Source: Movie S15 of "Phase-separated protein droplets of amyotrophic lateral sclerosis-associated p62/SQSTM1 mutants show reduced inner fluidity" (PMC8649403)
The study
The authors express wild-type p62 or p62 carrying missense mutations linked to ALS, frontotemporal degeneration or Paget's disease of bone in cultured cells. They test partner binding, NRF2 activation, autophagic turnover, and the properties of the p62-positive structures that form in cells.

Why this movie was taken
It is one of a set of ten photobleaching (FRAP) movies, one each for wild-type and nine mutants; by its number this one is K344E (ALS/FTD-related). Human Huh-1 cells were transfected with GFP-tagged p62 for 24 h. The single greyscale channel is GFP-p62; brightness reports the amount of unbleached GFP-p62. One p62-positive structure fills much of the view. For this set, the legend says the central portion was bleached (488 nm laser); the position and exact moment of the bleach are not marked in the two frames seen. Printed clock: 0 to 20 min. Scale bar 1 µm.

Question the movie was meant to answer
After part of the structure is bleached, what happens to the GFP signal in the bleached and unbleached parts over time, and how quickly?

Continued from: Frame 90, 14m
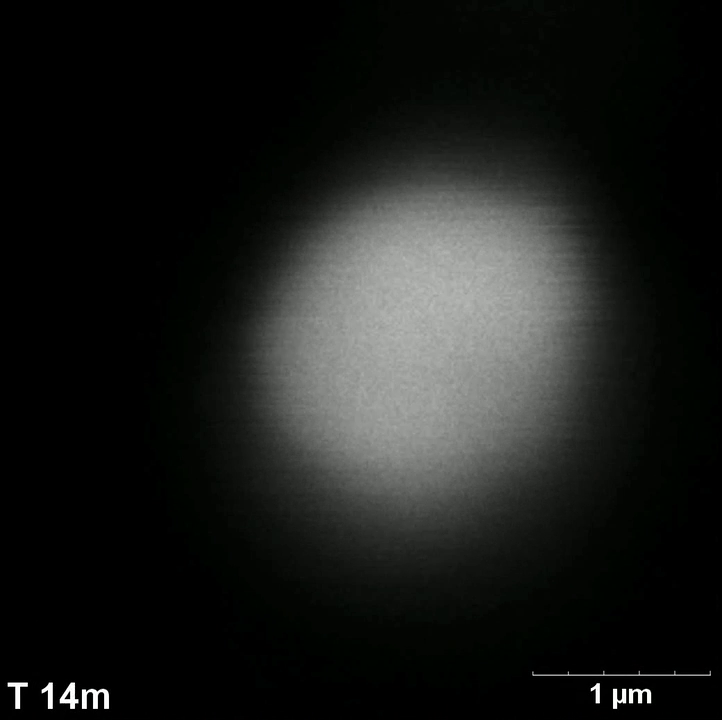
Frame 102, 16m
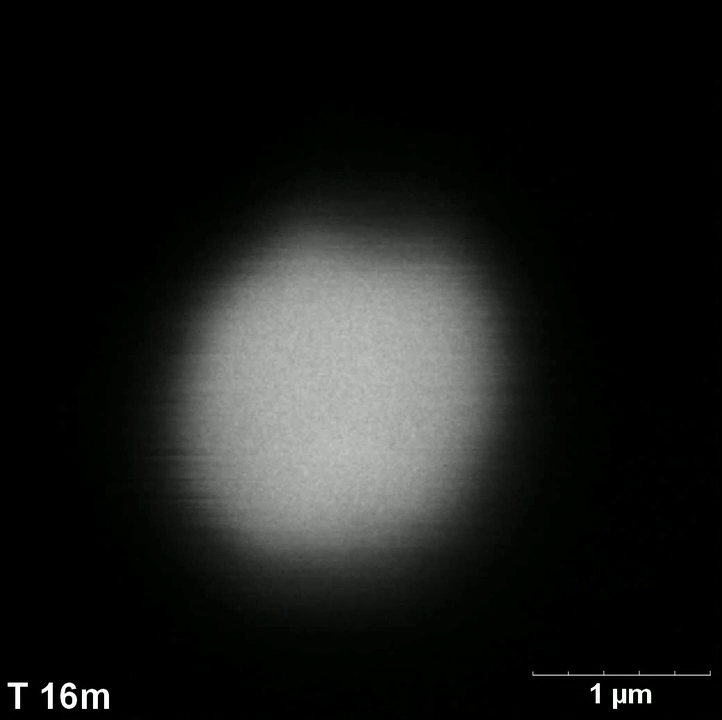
K344E p62 is now evenly mixed as far as this movie can tell. The faint slope seen at 14 min persists through about 15 min, weakens from 16 min and is gone only at the end, and no bleached zone returns. The halo tightens and GFP-p62 brightens by nearly a tenth through the middle of the body over the same steps. Internal mixing cannot add signal and the dark surroundings show no visible supply, so the slope was probably a focus or tilt effect, not the last bleached molecules spreading out.

The sustained absence of the bleached zone strengthens the case that most p62 can exchange, although a small fixed fraction could go unseen.

The body goes from oval to rounder and wanders, ending about 0.6 µm away, and in the last step its outline turns squarer, with a slight dent on one side. A change this abrupt is probably motion during scanning, though brief deformation of a soft condensate is possible. It is not evidence of fusion, splitting or relaxation.

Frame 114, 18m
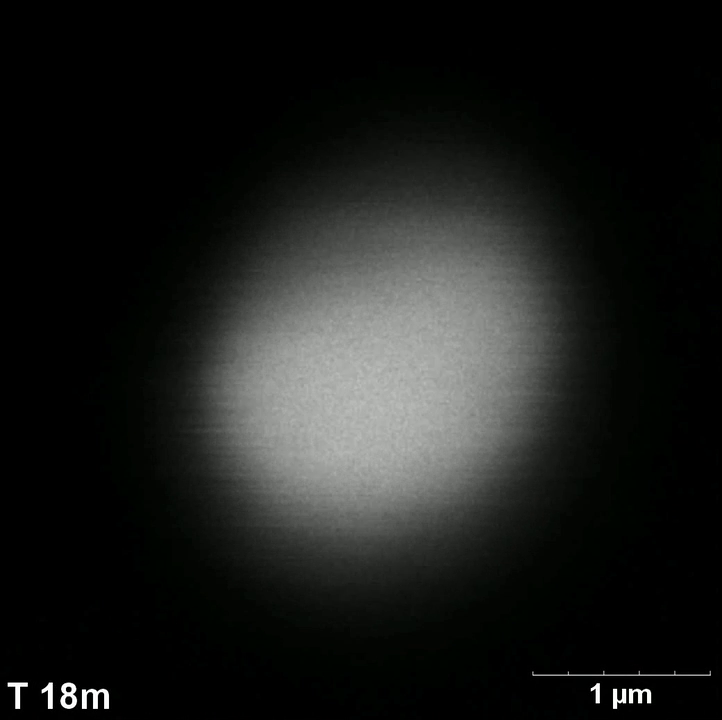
K344E p62 shows no further measurable exchange here, because the body is no longer imaged evenly. From about 17 min a dim shoulder grows along one flank, persists to 18 min and ends as a broad gradient into a wide, blurred halo, while GFP-p62 in the rest of the body stays nearly as bright. Diffusion flattens differences and cannot rebuild one, so this is not the bleached zone returning by p62 movement. The likeliest cause is that the body tilted or partly left the focal plane, leaving a thinner part of that flank in the section.

Rotation could instead have brought in a less-recovered region that lay above or below the earlier section. The evenness I described at 16 min therefore applies only to the plane then imaged, and a small slow or fixed fraction remains possible.

The squared outline gave way to an oval by 17 min, which fits scanning motion better than lasting deformation. The body ends only about 0.3 µm away, still a single cohesive mass.

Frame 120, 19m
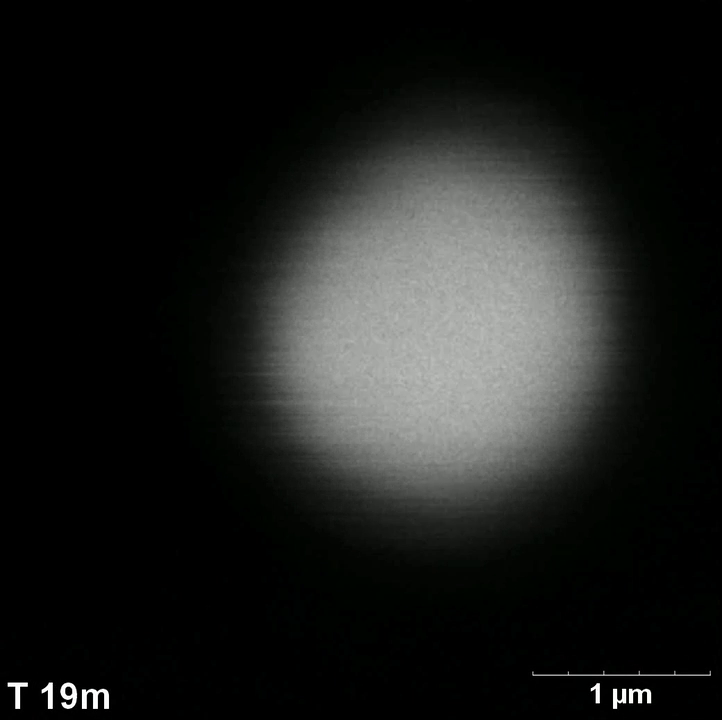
K344E p62 is again nearly evenly distributed across the imaged section, and the dim shoulder seen at 18 min has gone. It disappeared almost at once, early in this interval, as the body's edge came back into sharper focus. A faint slope stayed along the same flank and weakened to about a tenth by 19 min. The original bleached zone took many minutes to fill, so p62 exchange this slow could not have erased the shoulder within 20 s. Tilt or focus change is the better explanation. This weakens the alternative I raised at 18 min, a less-recovered region turning into view, although rotation could have carried such a region out again.

The body passes from oval to rounder and ends about 0.4 µm away without splitting. Its shape varies along with the focus, so this is not clear liquid relaxation. With almost no gradient left to follow, exchange probably continues unseen, and a small fixed fraction remains possible.

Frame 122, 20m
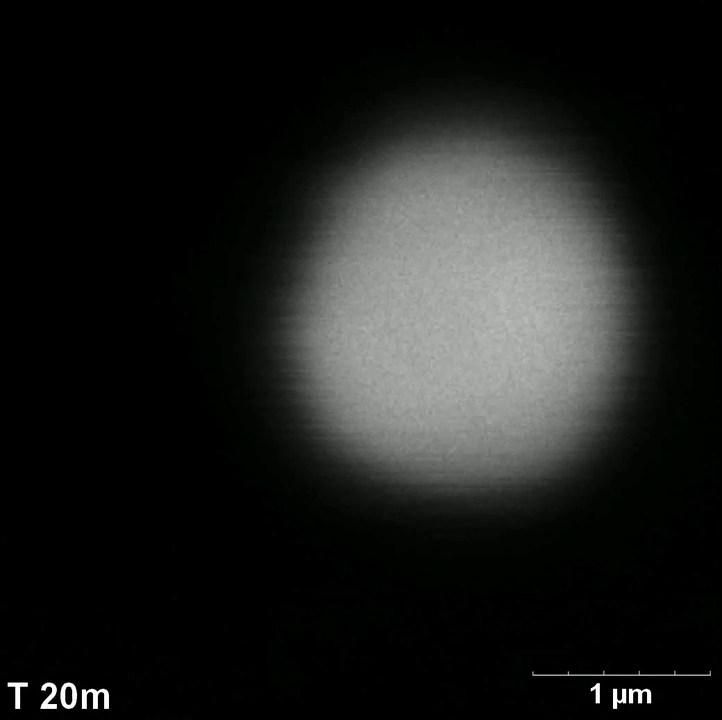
K344E p62 ends the movie evenly mixed across the imaged section, with no measurable change over this last step of about 20 s. GFP-p62 keeps about the same brightness, and neither the bleached zone nor the dim flank seen at 18 min returns. The body shifts only about 0.15 µm and shows a tighter halo, which probably reflects focus rather than p62 packing more densely or leaving.

Over the whole recording, most p62 in this plane appears able to exchange, losing about half of the bleach contrast in roughly five minutes and taking ten minutes or more to even out a patch about 0.7 µm wide. That fits a viscous, crosslinked condensate whose PB1 and ubiquitin contacts probably release and re-form slowly. Signal from the whole section stayed near three-quarters to four-fifths of its pre-bleach level while the unbleached side dimmed and the patch filled, pointing to internal redistribution as the main source. A small fixed fraction could still be hidden by tilt, focus or noise. This movie alone cannot say whether K344E alters mobility; that needs the wild-type recovery curve, ideally from bodies of similar size.

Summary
GFP-tagged K344E p62 forms a cohesive body about 2 µm across in a Huh-1 cell, within which molecules exchange slowly. From other work, p62 bodies need both PB1 polymerisation and UBA binding to polyubiquitin (PMC5939046), and PB1 filaments can be seen inside them (PMC6978347); here these contacts probably hold the body together while releasing and re-forming. The body was evenly filled at 0 min. The laser then darkened an off-centre patch 0.6-0.7 µm wide, whose border was less steep by 1 min.

Relative to the unbleached side, the patch core was about 15% as bright just after the bleach, a third at 1 min, nearly half at 3 min, 57% at 5 min, 65-70% at 6 min and three-quarters late in minute 7. It then paused until 9 min and reached about 90% at 12 min. No distinct patch remained on that side by 14 min. Dim flanks at 13-16 min and 17-18 min lay elsewhere or vanished too fast for this exchange and were probably tilt or defocus. At 20 min p62 was even again, though the whole body stayed dimmer than before bleaching. It wandered without splitting, and the patch moved some 45° around its centre between 1 and 4 min, as if the whole body turned or tilted, with no sign of rapid internal stirring.

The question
The bleached zone regains GFP-p62 until it matches its surroundings. About half of the contrast is gone after roughly five minutes, and evening out takes ten minutes or more. The unbleached side loses about 15% at once, probably from stray bleaching, then roughly another 10-15% over the next ten minutes as the patch fills. Signal from the whole section stays near three-quarters to four-fifths of its pre-bleach level. That is what internal redistribution predicts. Most p62 in this plane therefore appears mobile.

In the companion wild-type movie, a central bleach in a body of similar size loses half its contrast in about one minute and is nearly filled by 5 min, so this K344E body recovers several times more slowly. One body of each, with differently placed bleaches, cannot establish K344E's effect. The mobile fraction and the exact share of outside p62 remain uncertain because the body tilts.

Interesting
1. The body may be nearly closed to outside p62. Its total signal hardly rises after the bleach and its surroundings are dark, whereas in the companion T350A movie a smaller, more heavily bleached body regains much of its lost signal. Confidence is low to moderate, since focus and imaging bleaching also lower signal, and a small cytosolic supply could be masked. Test: bleach an entire body and, separately, half of one, with an unbleached neighbour as reference.

2. Exchange is slow although the body is round, suggesting a viscous or partly gelled network that may have rounded up while more fluid. Wild-type GFP-p62 bodies in Huh-1 cells have themselves been described as gels, with recovery taking about 9 min (PMC7782522), so the speed may depend on how much of the body is bleached. Confidence is moderate for slowness, low for the history. Test: repeat FRAP with matched body and bleach sizes and body ages, film fusion, and weaken PB1 or ubiquitin contacts.

3. The body wanders up to about 0.6 µm between views without fragmenting, perhaps driven by cytoskeletal forces or simply carried by cell or stage drift. Confidence is low. Test: track it in 3D against fixed beads and cellular landmarks, with and without actin or microtubule inhibitors.

